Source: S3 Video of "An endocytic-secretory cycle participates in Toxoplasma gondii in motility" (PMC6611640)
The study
The authors use live extracellular tachyzoites of the parasite Toxoplasma gondii to examine how material on the cell surface and plasma membrane is handled, and whether this relates to gliding, the parasite's form of movement over a substrate.

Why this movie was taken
It belongs to the live bead assay. Parasites on poly-L-lysine-coated dishes are given 40-nm fluorescent latex beads on ice so that beads can bind the surface, the medium is replaced by cold bead-free buffer, and the dish goes to the microscope, with a shift to 37 °C. In the paper's terms, parasites are 'unbound' (no beads), 'bound' (beads around the plasma membrane) or 'capped' (beads at the basal, posterior pole). Single panel: greyscale transmitted light with red overlaid, taken to be the beads. The strain is not stated for this clip; probably untreated wild-type (RH). Methods give a 60× objective and 1 frame per second, so 43 frames would be about 42 s; no clock or scale bar is visible in the frames supplied.

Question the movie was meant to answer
How do the position of the beads and the position of the parasite change over time, and how are the two related?

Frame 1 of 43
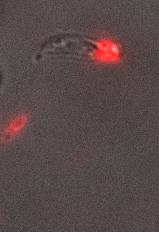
The tachyzoite is a crescent-shaped, polarised cell: its apical end secretes adhesins from micronemes, and its plasma membrane overlies a rigid inner membrane complex and cortical microtubules. In the standard model, actin and myosin A working between these membranes drive adhesins rearward; where adhesins grip the substrate, the cell glides forward. Surface material is also known to be swept to the posterior pole, either by the same motor or by a flow of membrane added in front and retrieved behind; earlier work found bead capping still occurs without an intact actomyosin motor (PMC5242020). The latex beads, bound to the surface in the cold, report that rearward transport, so the test is whether beads reach the back before, during or without displacement of the cell.

The upper parasite is already capped: nearly all its bead signal sits at one blunt pole, while the curved body and the narrower opposite end, probably apical, are almost bare. Because the beads were presumably distributed over the surface at first, rearward transport has probably run before this frame, though preferential binding there cannot be excluded. A second, weaker bead-positive object at the field edge is smaller than the cap itself and shows only two dark spots, without the outline of a parasite. It is more likely a deposit of beads or shed membrane than a bound parasite, although part of it may lie out of view. One frame cannot show whether the capped cell is gliding.

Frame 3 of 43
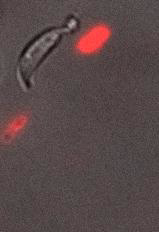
The capped tachyzoite is now moving with the bead-free end in front. It barely tilts at first, then within about one frame its tip advances roughly a third of its length, its rear more than half, and the body turns by about 45° along its own curvature. This supports that end being apical, and the path fits the start of circular gliding, although two steps cannot exclude a pivot on a single adhesion. In this cell the beads were at the rear before the displacement was seen, as expected if rearward surface transport can precede gliding.

The rear is now drawn into a thin neck and knob, probably surface membrane and gathered beads dragged behind the cell, perhaps held back by adhesion to the dish. The bead signal lies apart from the knob, about midway between where the rear was one frame ago and where it is now. That is what a moving cap would give if the bead image is taken shortly before the transmitted one, so the cap is probably still attached; shedding cannot be excluded from this frame alone.

The bead-positive deposit near the field edge stays still.

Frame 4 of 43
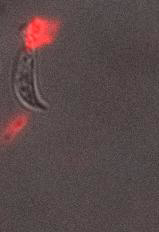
The tachyzoite is now gliding with its cap in tow. Its apical tip moves forward by about another third of a body length and curls round, and the rear follows by more than half a length along much the same arc instead of staying anchored. This makes a pivot on a single adhesion less likely and supports circular gliding, with the concave side facing the inside of the turn. For a cell about 7 µm long at one frame per second, the tip makes 2–3 µm/s and the rear about 4 µm/s, a fast burst compared with the peak of about 2 µm/s reported for tachyzoites in gel (PMC3906025). Myosin-driven rearward pulling on substrate-bound adhesins probably supplies the traction.

The beads travel with the parasite and again overlie its posterior end, so the cap was not shed; the gap one frame ago was probably a recording delay during fast movement. The front and middle stay bare, and no bead trail is left on the dish, so this surface material is being retained at the rear pole. The fainter bead signal on the trailing side could be a membrane tail or motion blur.

The bead-positive deposit remains unmoved.

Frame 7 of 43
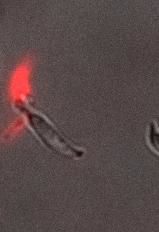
The capped tachyzoite keeps gliding apical end first, but in fits and starts. It creeps forward by a small fraction of its length in each of two frames, then advances about half a body length in the third, with front and rear moving together. Probably its grip on the dish limits the pace: new adhesions load against the myosin motor while rear ones hold, and a sudden release lets the cell surge. The crescent straightening and the rear narrowing again to a neck during the surge fit a rear under tension, though body twisting could look similar.

The bead cap follows step for step and the front stays bare, so surface material remains gathered at the posterior pole. The cap sits on the rear while the cell is slow and lags when it is fast, supporting a recording delay rather than shedding.

The cell passes alongside or over the small bead-positive deposit, which stays put, so that material is stuck to the dish and is not swept up. Another parasite's curved, apparently bead-free end enters from the far edge, so it too is moving.

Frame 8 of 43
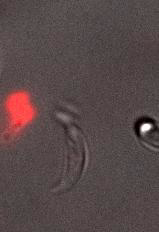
The tachyzoite surges again, its apical tip and rear each shifting by about half a body length, but this time it turns the other way. Since its first movement it has turned counterclockwise with its concave side facing the inside of the path; now it swings clockwise by about 60° and its concave side faces the opposite way. In a cell with a rigid cortex that reversal means it has probably rolled onto its other flank, not bent. The fainter outline and blurred rear suggest that part of the cell has lifted, or moved during exposure. A clockwise arc combined with a roll is how helical gliding is described, whereas circular gliding runs counterclockwise on one side (PMC3906025), so this step interrupts the circular pattern.

The bead cap now trails by about half a body length, lying roughly where the rear was one frame ago. Because it has itself moved forward and the front remains bare, a recording delay still explains it better than shedding.

The parasite at the far edge now shows a bright, dark-ringed end, probably because it has tilted upright. This could be twirling or helical rolling, and no beads are visible on it.

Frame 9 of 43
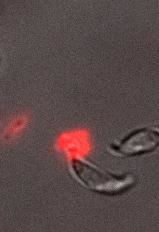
The tachyzoite rolls back to its earlier side and resumes its counterclockwise path. Its apical tip swings through about a body length, its rear advances about half as far, and the crescent again curves toward the inside of the turn, as it did before the previous frame. The rigid cortex makes a roll more likely than a bend, so the faint outline one frame ago probably showed the cell partly lifted and turning over. This one-frame excursion, a clockwise arc and a flip back, resembles a single turn of helical gliding inserted into a circular track; a brief loss of grip could look similar.

The bead cap has caught up and again meets the posterior pole, as a recording delay predicts, so it was not shed. Through the roll, the front and middle stay bare, showing that surface material is held at the rear.

The bead-free parasite has dropped from its tilted pose to lie flatter, which fits rolling or twirling. The bead-positive deposit remains still.

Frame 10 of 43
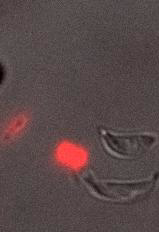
The tachyzoite keeps gliding in its restored counterclockwise turn, its apical tip advancing about a third of a body length and its rear somewhat less. The crescent keeps its concave side toward the inside of the path, and the cell now looks longer and thinner, with an evenly sharp outline, probably because its raised front has settled onto the dish. Forward travel after the roll excludes twirling in place, and a steady turn on one flank fits circular gliding.

The bead cap moves forward too but again lags, lying near where the rear was one frame ago. This repeats the pattern of earlier fast steps, so surface material is probably still held at the posterior pole.

The bead-free parasite has moved fully into view and lies flat as a crescent, pointed end leading. Its movement suggests that a visible bead cap is not required for motility, but without beads it cannot report its own surface flow. The bead-positive deposit stays still.

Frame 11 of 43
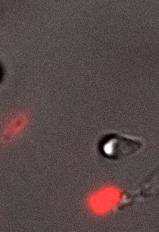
The capped tachyzoite surges again, advancing its rear by more than half a body length along the path its crescent had laid out. Its front has left the field, and what is visible of the body now slants further round in the same counterclockwise direction, as circular gliding predicts. The rear is faint and ragged, so the cell may be lifting or simply blurred by its speed, and another roll cannot be confirmed.

The bead cap advances about as far and now nearly touches the trailing end. Surface material therefore stays gathered at the rear through another fast step, with no bead signal left along the track, which argues further against shedding.

The bead-free parasite tips up from the dish: its outline shortens and one end becomes bright and dark-ringed, while that end gains almost no ground. This second tilt, about three frames after the first, suggests repeated rotation, as in helical gliding or twirling, and the motor is probably turning the cell without much forward travel in this step. The bead-positive deposit remains still.

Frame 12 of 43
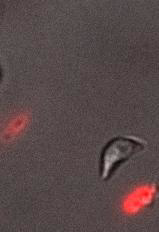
The capped tachyzoite has probably slowed after its surge, and its cap has caught up. The beads advance by about their own width and now overlie the trailing part of the body still in view. This realignment on a slower step is what a recording delay predicts, so surface material remains held at the posterior end. The signal is sharper than before and elongated, with two denser spots, which suggests joined bead clumps seen with less motion or better focus. With the front out of view, a second roll cannot be judged.

The bead-free parasite has dropped its raised end back onto the dish, now a slender tip pointing toward the capped cell, while its opposite end has hardly moved. A rear hold with the front lifting and landing again would fit the motor turning the cell on a posterior adhesion, with little net advance. This second tilt-and-drop supports repeated rotation, but does not separate twirling from a pause in helical gliding.

The bead-positive deposit stays still.

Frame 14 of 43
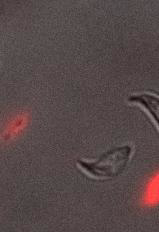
The bead-free parasite now rolls and advances, so its front is no longer just swinging about a held rear. Its slender tip sweeps clockwise, away from the capped cell, by about half a body length in two steps. Its rear follows by about a fifth, mostly in the second step. Meanwhile its concave side changes from facing the cap to facing away. In a cell with a rigid cortex, that reversal fits a roll about the long axis. A clockwise arc, rotation and forward travel together are what is described for helical gliding (PMC3906025), which they favour over twirling in place.

The bead cap keeps advancing, turning along the field edge and then partly out of view. It stays compact and leaves no trail, consistent with retention at the rear, although the pole itself cannot be checked. A curved parasite tip also enters beyond the cap and extends about half a body length. It may be the capped cell coming round on its counterclockwise path or a separate parasite.

The bead-positive deposit remains still.

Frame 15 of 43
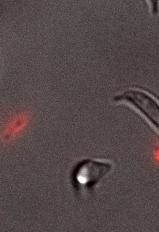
The bead-free parasite lifts its front off the dish for the third time, its body foreshortening around a bright, dark-ringed end while its rear moves up by a little under half a body length. Tilts three to four frames apart suggest a repeating rotation. Because the rear now advances instead of holding, this is probably one turn of helical gliding, in which the apical end is known to lift and flip over between clockwise arcs (PMC3906025).

The curved parasite at the field edge is probably the capped cell coming round. Its bare, narrow tip advances by about a sixth of a body length, and the beads move up faster to lie close behind its visible body, as a lagging cap catching up would. If so, it has turned through most of a circle, always counterclockwise apart from the brief roll, which supports circular gliding, and surface material has stayed at the rear through the turn. The pole itself remains out of view.

A further parasite tip appears at the far edge. The bead-positive deposit stays still.

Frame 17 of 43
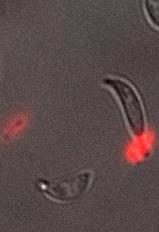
The capped tachyzoite has nearly completed a counterclockwise circle and still carries its surface cargo at the rear. Its whole body is now in view, with a bare front and middle and a broad bead cap enclosing the posterior pole, which confirms its identity. Surface material has therefore been retained through the turn. The cell first advances about a third of its length. Its apical tip then nearly stalls while the rear and cap swing sideways together, probably because the front grips the dish and the rear hold is loose. Because the beads swing with the pole, they behave as attached cargo. A path that closes on itself, with the concave side on the inside, is that of circular gliding; the one brief roll was the exception.

The bead-free parasite lands its lifted front ahead, and its rear follows by about a third of a body length, which favours helical gliding over twirling. Its tip turns bright again, probably starting another lift. Two modes of gliding are thus running side by side on the same dish.

The parasite at the far edge stays partly in view, with no beads on the visible part, while the bead-positive deposit stays still.

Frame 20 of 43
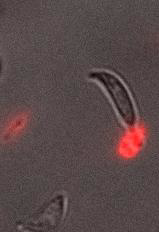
The capped tachyzoite stalls, then makes one short step. It is almost still at first, glides about a sixth of its length along its own curve within one frame, then slows again. Its motor is probably still engaged, but release of its hold on the dish seems to set the timing. Its curvature keeps the same side, so it does not roll here.

The cap trails the rear pole but stays joined to it: a thin neck of surface material, roughly 1 µm long, runs from the tapered rear into the bead-laden clump and is still present as the cell slows. The gathered material therefore no longer lies flat on the pole but hangs behind it, so the small lag is a real separation as well as a recording delay. Surface cargo remains linked to the posterior pole, probably by stretched membrane.

The bead-free parasite lifts for a fourth time, bright and dark-ringed, then lands with its tip ahead and its rear following toward the field edge. Lifts every three or four frames with net travel now strongly favour helical gliding.

The parasite at the far edge leaves, and faint bead signal appears briefly nearby, possibly its trailing cap. The bead-positive deposit stays still.

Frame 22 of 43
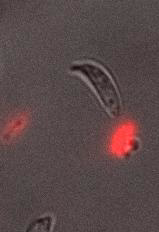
The tachyzoite breaks the visible neck to its cap. It first advances nearly a fifth of its length along its curve, keeping the neck of surface material taut behind it, then makes a smaller step, so the motor still has traction. The cap follows only about half as far. In the last frame the neck is gone, the rear ends in a faint taper, and the refractile material that had been spread through the bead signal has pulled together about 1 µm further from the cell. That is what recoil of a stretched membrane tether would look like, with the motor's pull against cargo stuck to the dish as the probable cause; a clump briefly tipping out of focus could look similar. A thinner, unseen thread may remain, and whether the cap rejoins will tell.

The bead signal itself has not yet followed this shift, as expected if it is recorded just before the transmitted image.

The bead-free parasite lifts a bright, dark-ringed front again as its rear slides toward the field edge, continuing helical gliding. The bead-positive deposit stays still.

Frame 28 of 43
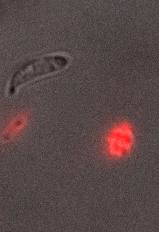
The tachyzoite has shed its cap and glides on without it. It first advances nearly half a body length, leaving a clear gap behind a rear that is now rounded instead of tapered, as if released from a drag. It then stalls, yet the beads do not catch up. They stay put while the cell later surges about another half length, so a recording delay cannot explain this gap. Tension between the motor's pull and cargo stuck to the dish probably broke the main link; proteolytic release of surface adhesins, known in tachyzoites (PMC2858701), may also contribute.

Between the surges, the cell slips back by about a sixth of its length, toward the cap, as its apical tip lifts and turns bright, then lands and moves on. Loss of front grip, or recoil on an unseen thread to the cap, which stays elongated, could cause this. The crescent keeps its curvature and the cell comes back to where it began and passes through its starting heading, closing one counterclockwise circle in about 25 s: circular gliding. Continued movement shows that traction does not require the attached cap.

The bead-free parasite leaves the field, and the bead-positive deposit remains still.

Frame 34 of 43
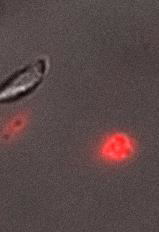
The shed clump collapses just after the parasite's last surge, perhaps because a final thread to it gives way. Within a frame or two it changes from an elongated form to a rounder one as its cell-facing end draws in by about 1 µm, and then it stays put with little further change. That resembles elastic recoil of stretched membrane once tension is lost; a loose clump rolling over or settling would look similar, and no thread is seen.

The parasite creeps forward by about a tenth of its length and nearly stalls, then makes one short step that carries its front out of view. Its body turns bright and dark-rimmed, and the side facing the clump changes from concave to convex, so it has probably lifted and rolled onto its other flank, with the motor turning the rigid cortex. The rear then holds while the body swings. This ends the circular track: circular and helical gliding are known to start from opposite flanks (PMC11631758), so the cell may be entering a helical turn, although the hidden front leaves doubt. No new cap is visible at the rear. The bead-positive deposit stays still.

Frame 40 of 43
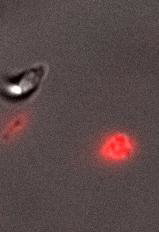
The tachyzoite keeps its rear on the dish while its body swings and its front finally lifts, so the motor is probably still turning the cell but with almost no forward travel. For about four frames the body shifts only slowly around the nearly fixed posterior pole. Then, within one frame, the body foreshortens around a bright, dark-ringed spot as the front tips up, and the rear slips sideways only slightly. The raised pose barely changes in the next frame. Probably the front adhesions let go while posterior ones held; a passive loss of front grip would look similar. The pose matches the lifts of the bead-free parasite as it glided helically, so this could be the lift of a stalled helical turn or the start of twirling; without net advance or a landing the two cannot be told apart.

The shed bead clump neither moves nor follows the swing, which supports complete separation. No bead signal reappears on the visible parasite, so its activity continues without detectable surface cargo. The bead-positive deposit stays still.

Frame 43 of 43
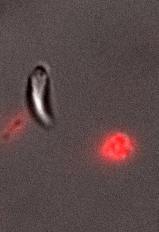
The tachyzoite swings its raised front round its held rear and sets it down facing a new way, with no net advance. Within one frame the foreshortened body turns counterclockwise by roughly 60° about a nearly fixed posterior pole. Over the next two it lengthens and the bright spot stretches into a streak as the slender apical end comes down. The concave side also changes hand relative to the rear-to-front axis, so the rigid cell has probably rolled back to the flank it used on its circular path. The motor probably supplied the torque while posterior adhesions held. Twirling is reported to turn clockwise (PMC3906025), so the flip that ends a helical turn, here stalled at the rear, is the better fit; passive falling could explain the landing, but less easily the rapid swing.

The shed clump stays put, no bead signal shows on the parasite, and the bead-positive deposit remains still.

Overall, this parasite was capped before its movement was seen, carried the cap round most of a circle, lost it and kept moving. That fits rearward surface transport accompanying motility, but capping itself was never caught, so causality is untested here.

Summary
Toxoplasma tachyzoites are thought to glide by using actin and myosin A to pull secreted adhesins rearward, while surface material also flows to the posterior pole, a flow that can run without an intact actomyosin motor (PMC5242020). The beads report that surface material. Times assume one frame per second.

At 0 s one parasite is already capped, with a bare front and middle. From about 2 s it glides apical end first, in bursts and pauses, counterclockwise and with its concave side inside the turn, as in circular gliding, and its cap stays at or just behind its rear. A brief roll onto the other flank and back interrupts this at about 7–8 s. By 16 s it has nearly closed the circle, still capped. At 17–20 s the cap hangs behind the rear on a short neck; at 21 s the neck is gone, and from 22 s the cap stays behind while the cell glides on and completes the circle by 26–27 s. At 28–29 s the clump draws in and rounds up, perhaps as a last thread broke. At 31 s the parasite rolls again, then mostly swings and lifts around a held rear until 42 s. A bead-free parasite glides helically, lifting its front every three or four frames. A small bead-positive deposit, which lacks a parasite outline, never moves.

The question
Answered for what follows capping, not for capping itself. Beads sit at the rear before displacement is seen (frame 1), follow the gliding parasite through bursts, a roll and most of a circle (frames 3–21), then lose their visible neck (frame 22) and lie on the dish while the parasite moves on (frames 23–43). Bead position is thus tied to the posterior pole until the link breaks, and an attached cap is not needed for continued motion. The apparent gaps during fast steps before that are mostly recording delay. Redistribution of beads from the whole surface to the rear is not seen here. In the paper's companion clip S1, a nearly stationary parasite gathers its beads at one pole within about 10 s, so capping can occur without gliding; neither clip shows that capping drives gliding. This clip has no clear bound, uncapped parasite to compare with.

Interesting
1. The cap is shed as one clump after a neck forms and disappears, rather than as a trail. In gel, antibody-labelled surface protein is swept back and left as a continuous helical trail (PMC9839348). Beads may cross-link surface membrane into a package that leaves by tether rupture, perhaps helped by adhesin cleavage. Shedding is certain; rupture is likely, cleavage a guess. A membrane dye with faster imaging, or a rhomboid-protease (ROM4) mutant, could test it.

2. The parasite moves in bursts, and the taper of its rear during some bursts suggests that release of rear adhesion sets the pace. The bursts are clear, the cause only moderately likely. Traction-force imaging, or changing the poly-L-lysine density, could test it.

3. About ten seconds after losing its cap, the parasite leaves its circular track, rolls to the other flank and then pivots on its rear. The modes are thought to start from opposite flanks (PMC11631758), so this may be a chance switch toward helical turning, or loss of surface material may alter traction. Confidence is low: this is one cell, and it surged twice after the neck was lost. Tracking many parasites before and after shedding, with labelled MIC2, could test it.

